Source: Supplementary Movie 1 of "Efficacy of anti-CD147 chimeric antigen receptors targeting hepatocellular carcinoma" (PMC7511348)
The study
The authors give human T cells, NK cells and the NK-92MI cell line a chimeric antigen receptor (CAR) that recognises the surface protein CD147, and test how these cells act on human liver cancer cells in culture and in mice.

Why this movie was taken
It follows live the target cells used in bulk release and luciferase assays. 100,000 SK-Hep1 cells (human liver adenocarcinoma line, CD147-positive) expressing GFP were seeded in a 4-well chamber overnight; next day 200,000 CD147-CAR-NK-92MI cells were added. Green is GFP in the SK-Hep1 cells; no label is described for the NK cells. The three panels are unlabelled but appear to be, left to right, transmitted light, GFP and their overlay. Olympus TIRF microscope, 37 °C, 5% CO2, one image every 30 s. The description says 6 h, but the printed clock runs from 00:00:00 to 02:59:30. Scale bar appears to read 80 µm (small print). No control condition is shown.

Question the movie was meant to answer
What happens over time to the shape, position and GFP signal of the target cells when they share a dish with CAR-NK cells?

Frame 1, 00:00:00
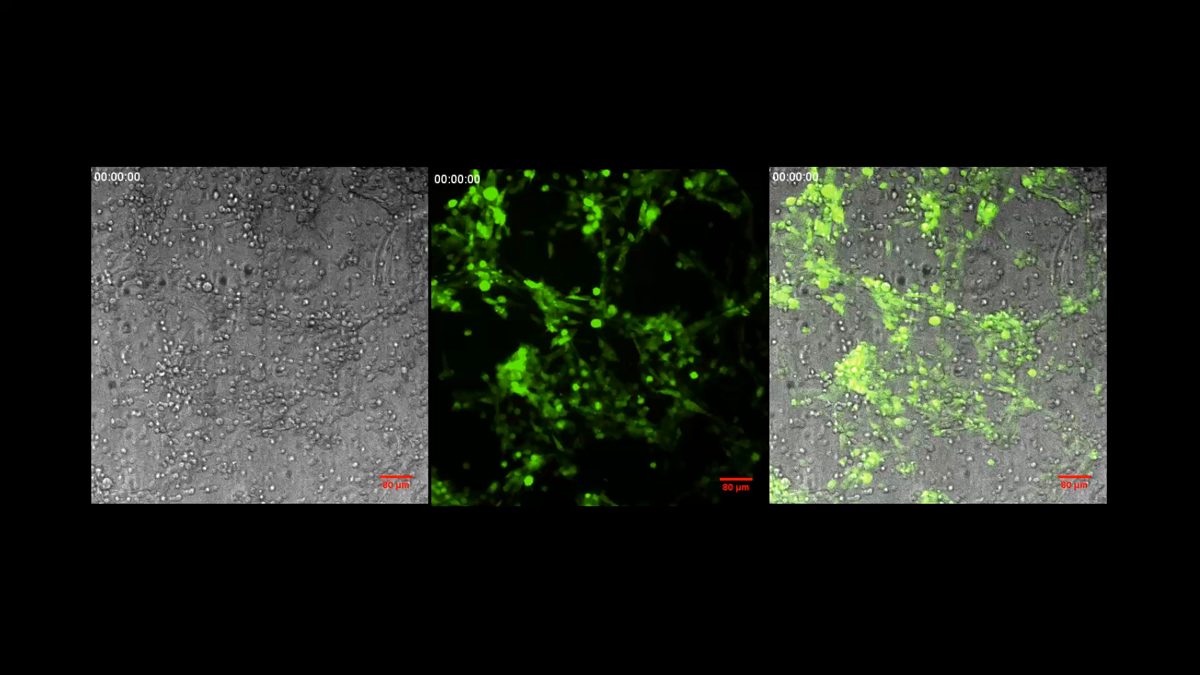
SK-Hep1 liver cancer cells share this dish with NK-92MI killer cells carrying a CAR against CD147, a protein on the tumour cell surface. In other work, CAR binding makes the killer cell build a tight synapse and release perforin and granzymes, so the target rounds up, blebs and dies. Soluble GFP fills the cytoplasm, so it reports cell shape and, because it escapes through a ruptured membrane, membrane integrity; it does not report CAR binding or caspase activity. NK-92MI cells can also kill through their natural receptors, so without a control the movie cannot assign a death to the CAR.

At the start, most tumour cells still hold their GFP. They form a loose network of adherent clumps joined by spindle-shaped, spread cells, with cell-free gaps between, so many are anchored and pulling on the substrate. Brightness varies widely, probably through uneven expression and cell thickness. Some bright cells are already round; they may be dividing, poorly attached or under early attack, and one frame cannot tell. Many small, round, GFP-negative cells lie over the clumps and in the gaps. They are probably the NK cells, already close to many targets, though proximity alone does not show synapses.

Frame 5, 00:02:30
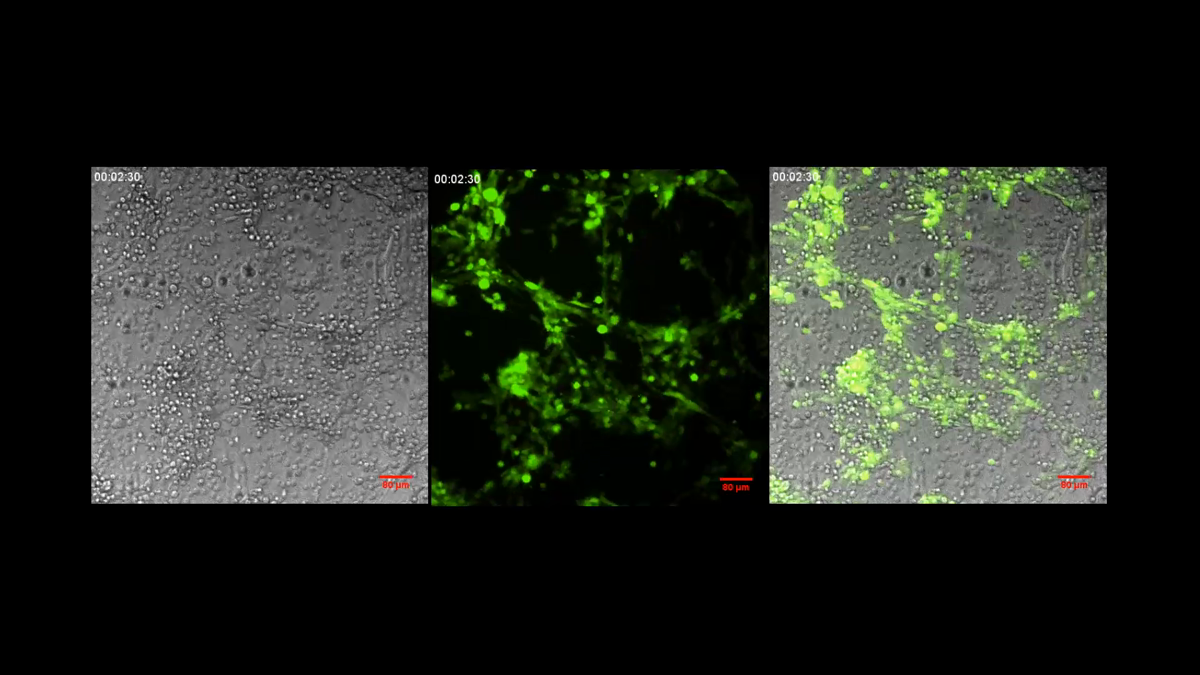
Part of the tumour-cell network gives way while its cells still hold their GFP. Between about 00:00:30 and 00:01:30 the thin bridge to the bright upper clump loses its continuity. The elongated cell on the other side draws in toward the neighbouring strand, leaving isolated cells in the gap. The clump is already edging away, and it keeps pulling back toward the upper tumour cells at a nearly even pace, roughly 20–25 µm per minute, up to 00:02:30. A purely elastic snap would start fast and slow within seconds, so this steady withdrawal looks more like a detached clump being hauled in by actomyosin tension through its remaining contacts; a faster snap hidden between images up to a minute apart is possible. The clump stays bright as it moves, so this is detachment rather than obvious membrane rupture.

NK attack could have weakened the anchor, but so could poor adhesion or disturbance from adding cells; no individual hit is resolved. Elsewhere, most spread cells and round bright cells persist with little change. The small GFP-negative cells, probably NK cells, look crisper and denser around the clumps, but the transmitted-light focus also shifts, so their recruitment is unproven.

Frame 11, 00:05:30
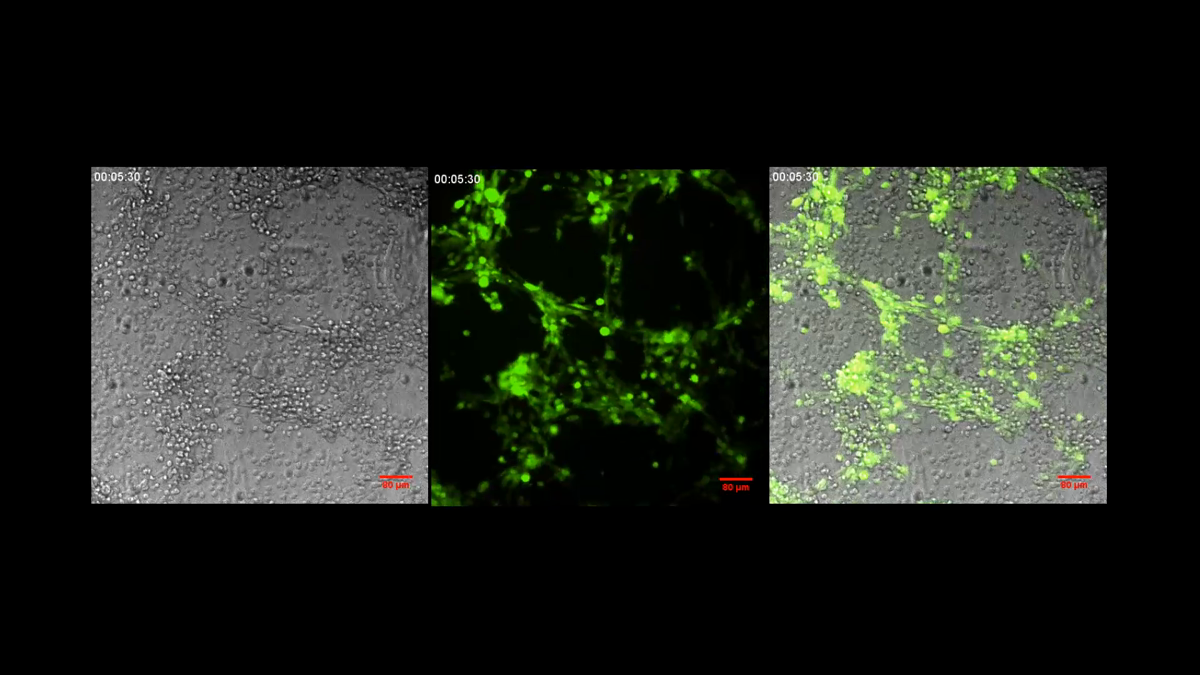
The tumour-cell network stops moving after its first break and then largely holds, with no clear wave of killing yet. The detached clump keeps drawing up at no less than its earlier pace until about 00:03:00, then stops by about 00:03:30–00:04:00, when it has merged with the upper tumour cells and little of it remains in the gap. It halts where it meets its neighbours rather than slowing gradually after a snap, so sustained pulling through cell contacts explains the movement better than a fast recoil with a viscous tail. The clump stays bright while it is in view, so the movement itself shows no membrane rupture.

Neighbouring strands shift only slightly and their thin bridges persist, so other anchors still bear load. The large round cells beside the central junction keep their outline and GFP, showing that rounding has not yet led to obvious leakage.

Small unlabelled cells, probably NK cells, remain crowded over the clumps and look more tightly packed near the right-hand cluster. They may be searching or forming contacts, since NK killing usually takes many minutes, but changing focus and unresolved synapses leave this a guess.

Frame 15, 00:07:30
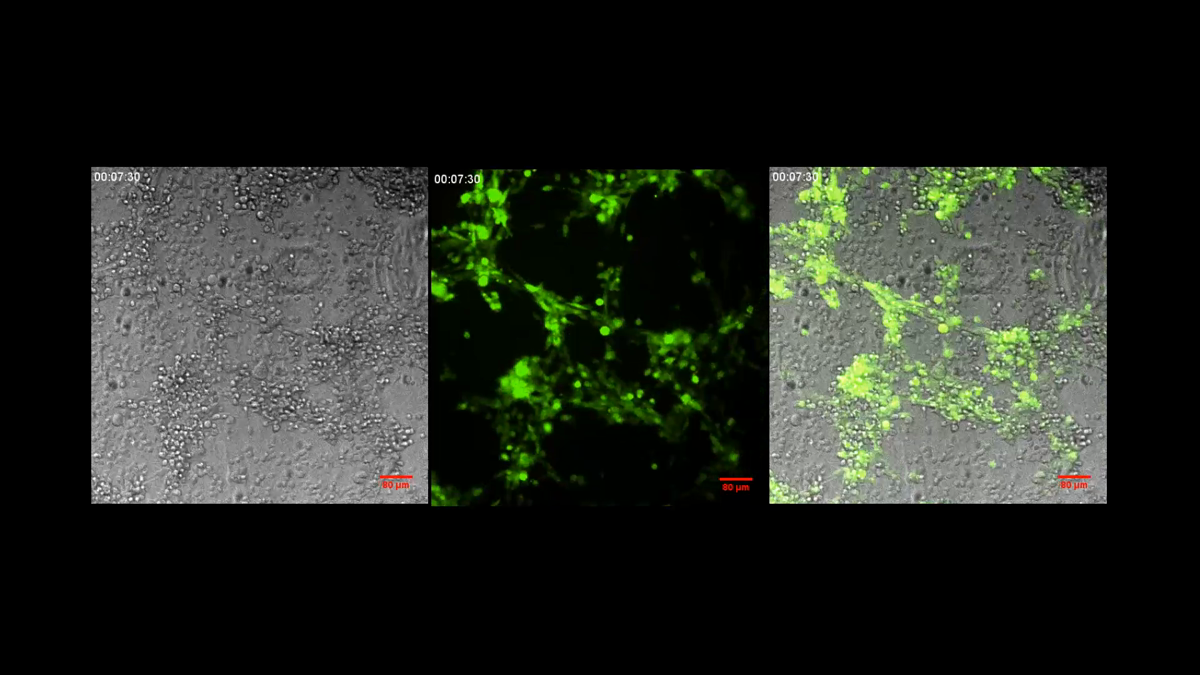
A second tumour-cell bridge fails, so the anchors that outlasted the first break were themselves close to their limit. The thin strand running from the upper clump to the central junction is continuous until 00:06:30, but by 00:07:30 its upper half is gone. Cells on the upper side have drawn into the clump, while those below have gathered into a short, irregular stub above the junction. This retraction toward both ends again fits stored tension released at a failed contact or adhesion, and both remnants keep their GFP, so gross membrane rupture is not evident.

The right-hand cluster also looks more compact, as if its cells are losing spread attachments. Two failures within minutes suggest a general weakening of adhesion, perhaps from NK cells crowding and engaging the targets, although handling or poor attachment could do the same. The round cells beside the junction stay put and bright, so rounding there still has not progressed to visible GFP loss.

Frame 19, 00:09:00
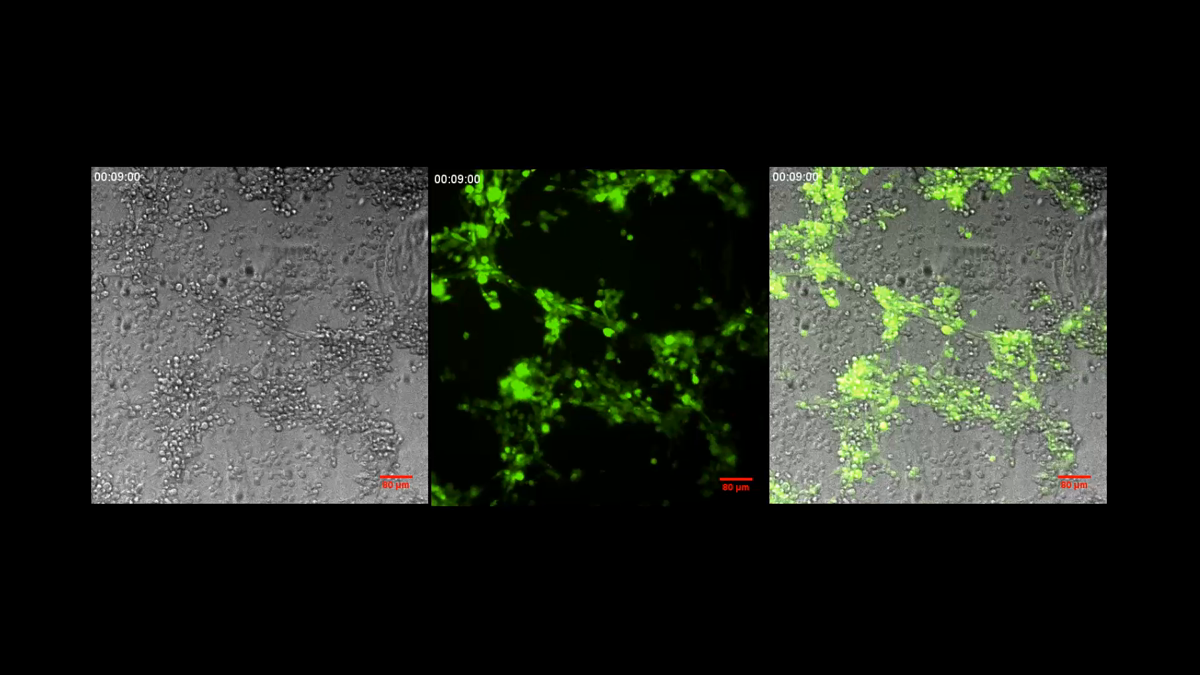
The tumour-cell network keeps collapsing into separate clumps as its cells lose spread attachments. By 00:08:30 the stub above the central junction has shortened toward it, while the upper clump has drawn the other way. Two elongated cells below that clump shorten, and with their neighbours they come away from it and are carried about 50 µm across the gap toward the upper-left clump by 00:09:00. That is far faster than tumour cells usually crawl, so they are probably being pulled by a tether too thin or too faint to see, or carried by flow. The tapered end of the central strand has also withdrawn into a blunt, bright knot, leaving only a faint tether to the upper-left cells.

Movement does not die away after 00:08:30: the network keeps shifting at about the same rate to 00:09:00, so tension is still being released or generated. Failures on several sides strengthen the case for widespread loss of adhesion, though NK attack and poor attachment remain indistinguishable.

The large round cell at the junction keeps its GFP but becomes pear-shaped at 00:09:00, probably tugged by neighbours or contracting its own cortex. Shape is still changing before any clear GFP loss.

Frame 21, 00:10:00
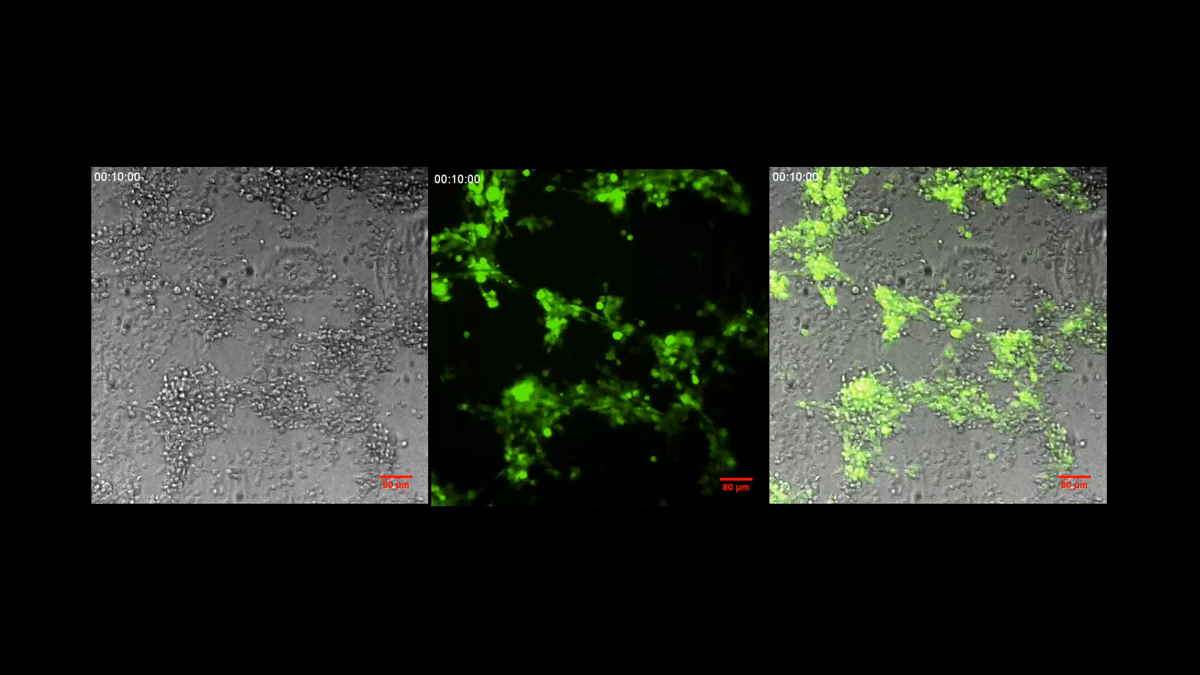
The tumour-cell network makes its largest half-minute movement so far, with several parts giving way together. Between 00:09:00 and 00:09:30 the large lower-left clump merges its two bright lobes as its upper edge drops in, the neighbouring strand draws in along its upper margin, and the upper cells also pull together. Overall motion roughly trebles, then halves again by 00:10:00 without stopping. Simultaneous movement over hundreds of micrometres suggests that anchors shared by the whole network let go and actomyosin tension gathered the cells; it does not point to one local hit. The mound's blurred edge fits cells piling up above the focal plane.

The loose group crossing the gap below the upper cells gathers into one patch and keeps moving toward the upper-left clump. Two bright round cells, one beside the mound and one in the strand, are no longer distinct; they may have been drawn into the mass, so this does not establish GFP leakage. The mound itself stays bright.

The large junction cell becomes rounder again, still full of GFP, so its pear shape was a passing deformation, not a step toward rupture. Small unlabelled cells, probably NK cells, remain over the clumps, but no individual attack is resolved.

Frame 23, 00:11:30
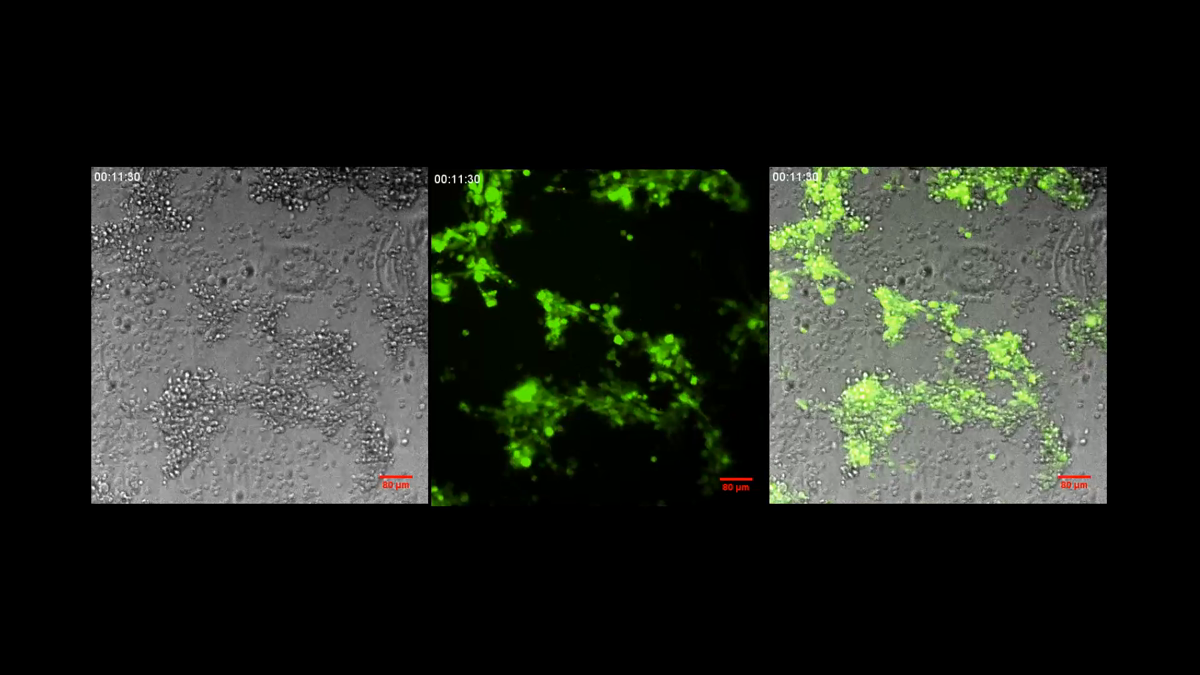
The tumour-cell network splits again, now between the right-hand cluster and the cells at the edge of the field. A loose bridge of dim GFP cells joins them at 00:10:00. By 00:11:00 it has parted, with the cluster contracting inward and the edge cells drawing the opposite way, and both stay gathered at 00:11:30. No image falls inside that minute, so the speed of the break is unknown, but withdrawal to both sides again fits tension released at a failed link, and adhesion is failing across the field.

The fan of cells beside the central strand folds into a narrow curved cord. The patch that was crossing the gap reaches the upper-left clump and joins it, so whatever pulled it held to the end. The lower lobe of the lower-left mound also becomes compact.

The crowded unlabelled cells clear from the new gap as the tumour cells withdraw, while scattered ones on the bare substrate stay put. The crowded cells are therefore probably attached to the tumour cells, which fits NK–target contacts but does not prove synapses or CAR binding. The bright round cells keep their GFP, so detachment still runs ahead of any clear leakage.

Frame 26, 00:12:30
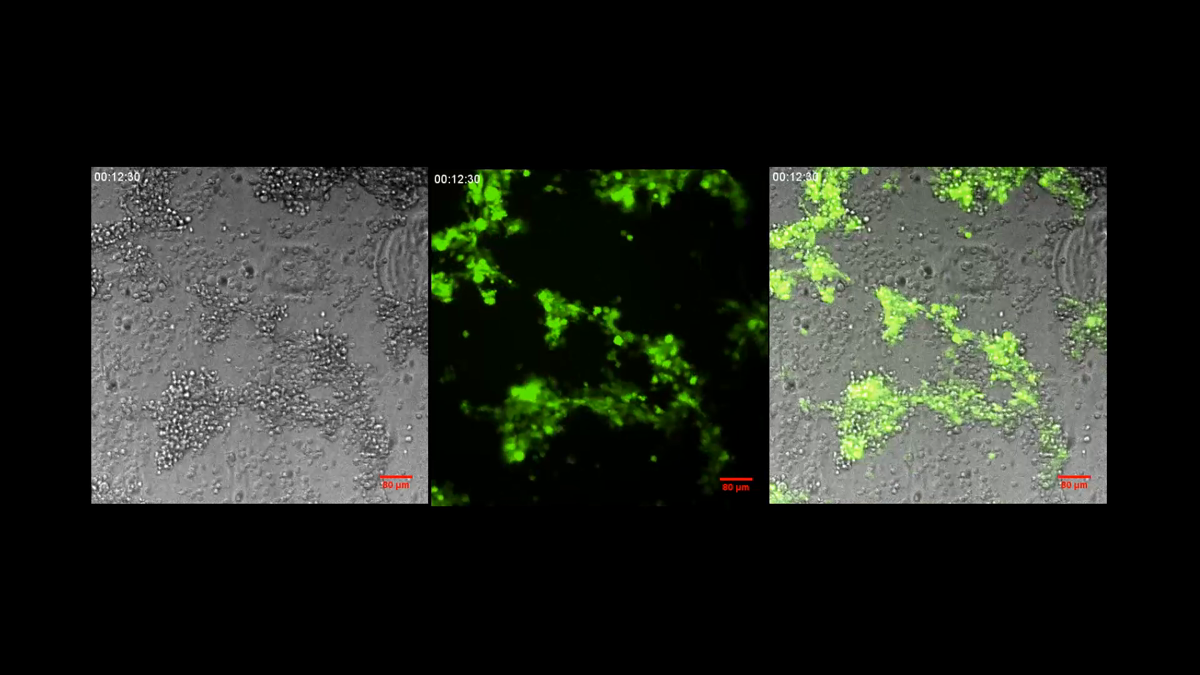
The lower-left tumour mound keeps pulling its margins in, and its last link to the central strand now seems to carry concentrated tension. Between 00:11:30 and 00:12:00 its lower lobe tightens and swings outward, while a trailing string of faint GFP cells is drawn toward it. Some of that string is no longer distinct, but its cells were so dim that merging or defocus explains this as well as leakage. By 00:12:30 the broad, ragged bridge between mound and strand has narrowed into a straighter thread as the strand's near end folds inward. Contraction on both sides, with fewer anchors sharing the load, would stretch such a link; whether it will fail is open.

In the upper bridge, a bright oblong cell or pair becomes compact and lumpy by 00:12:00 and stays so. It keeps its GFP, so it may be rounding, rotating or starting to bleb; an NK hit is not resolved. The mound's distinct round cell partly blends into its neighbours.

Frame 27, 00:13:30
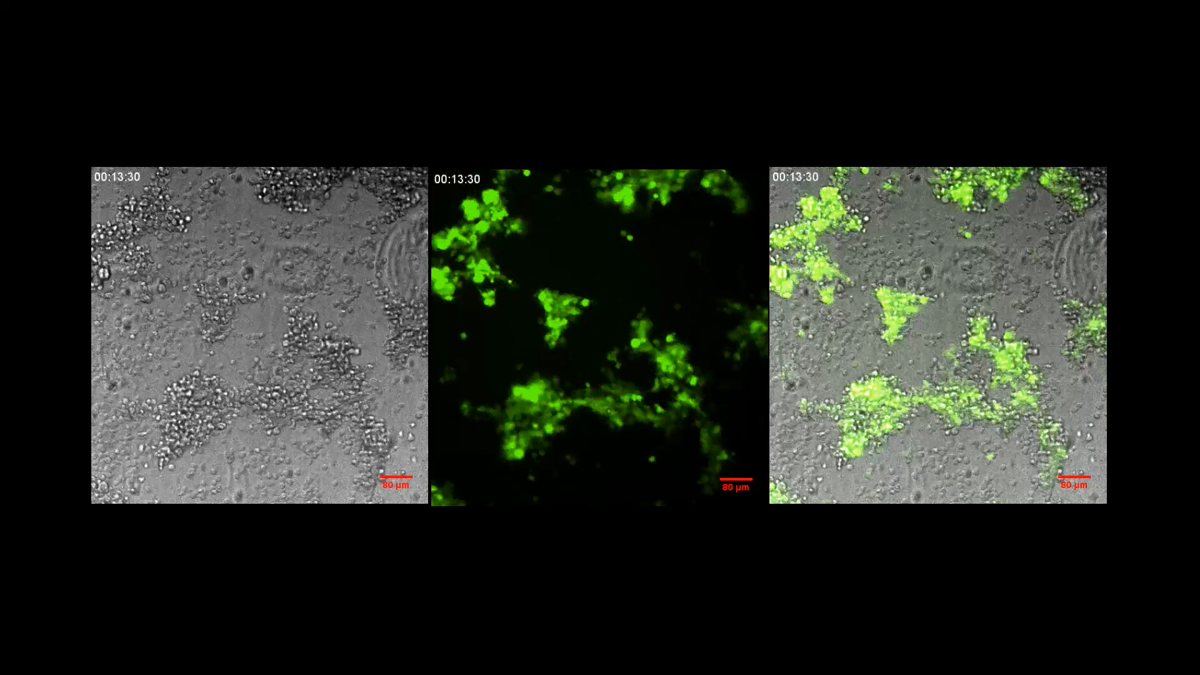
The upper bridge of the tumour-cell network breaks, leaving the central wedge-shaped clump with only a faint tether to the upper-left cells. At 00:12:30 a chain of GFP-positive cells still joins it to the right-hand cells; by 00:13:30 that chain has been pulled tens of micrometres into the right-hand group. The compact bright cell goes with it, still round and full of GFP. A round cell now at the wedge's tip was probably part of the bridge and recoiled the other way. The wedge barely shifts otherwise, so it is still anchored. Unlabelled cells clear from the gap with the tumour cells, again suggesting attachment to them.

The mound's narrow thread, which looked most strained, still holds, so local adhesion probably matters as much as tension in deciding which link fails.

In the upper-left clump, an elongated cell or small group gathers into a larger, brighter rounded mass. Rounding thickens cytoplasm, so the gain need not mean more GFP. Leakage is still not evident.

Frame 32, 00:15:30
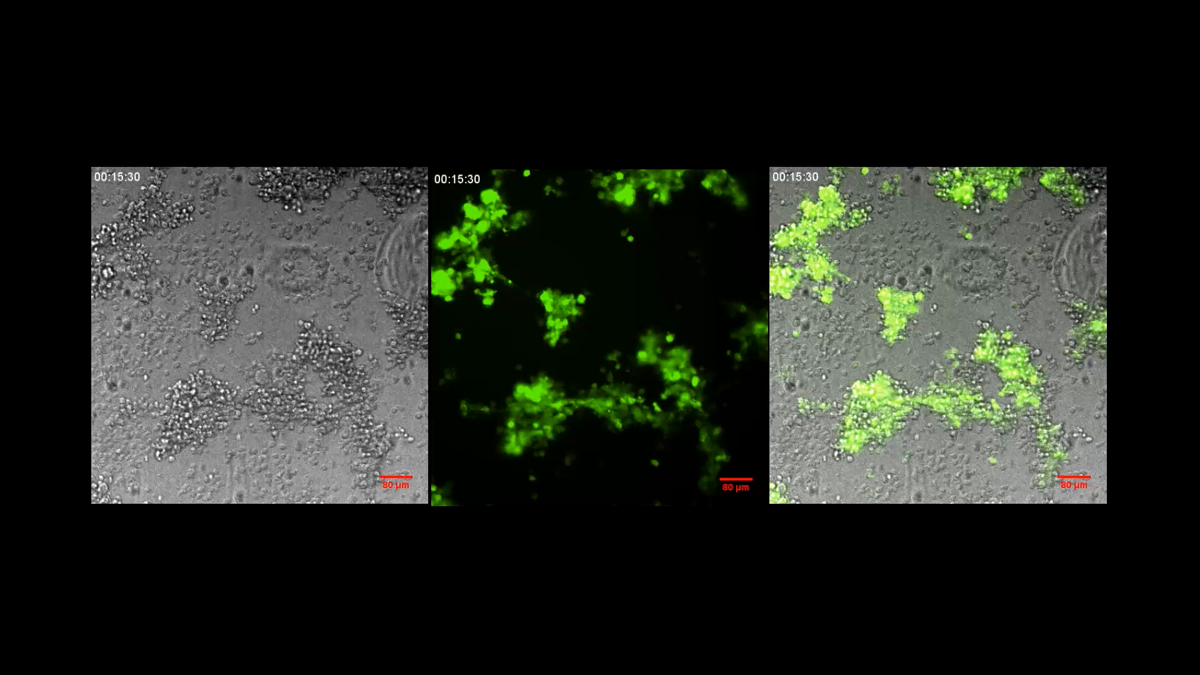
The right-hand tumour cells continue to contract after the upper bridge broke. By 00:14:30 their loose tip has sunk toward the body of the group, carrying the bright round cell with it, and the cells beneath have packed into a denser arch. A faint fringe on the arch's inner side also draws in, leaving a cleaner gap beside the central strand. Little more moves by 00:15:30, which fits a slow relaxation in which cortical contraction and cell–cell contacts gather cells that have lost part of their footing.

The tip's round cell looks oblong at 00:14:30 and compact again by 00:15:30. It still holds GFP, so this is deformation or turning rather than visible rupture. The dim cells around it blur, probably because they are lifting out of focus.

The lower-left mound leans slightly away from the strand, yet their link holds, so its anchors still carry load. The wedge stays put, with only its tip cell drawn in. Unlabelled cells, probably NK cells, remain over the clumps, but no GFP loss can be tied to a hit.

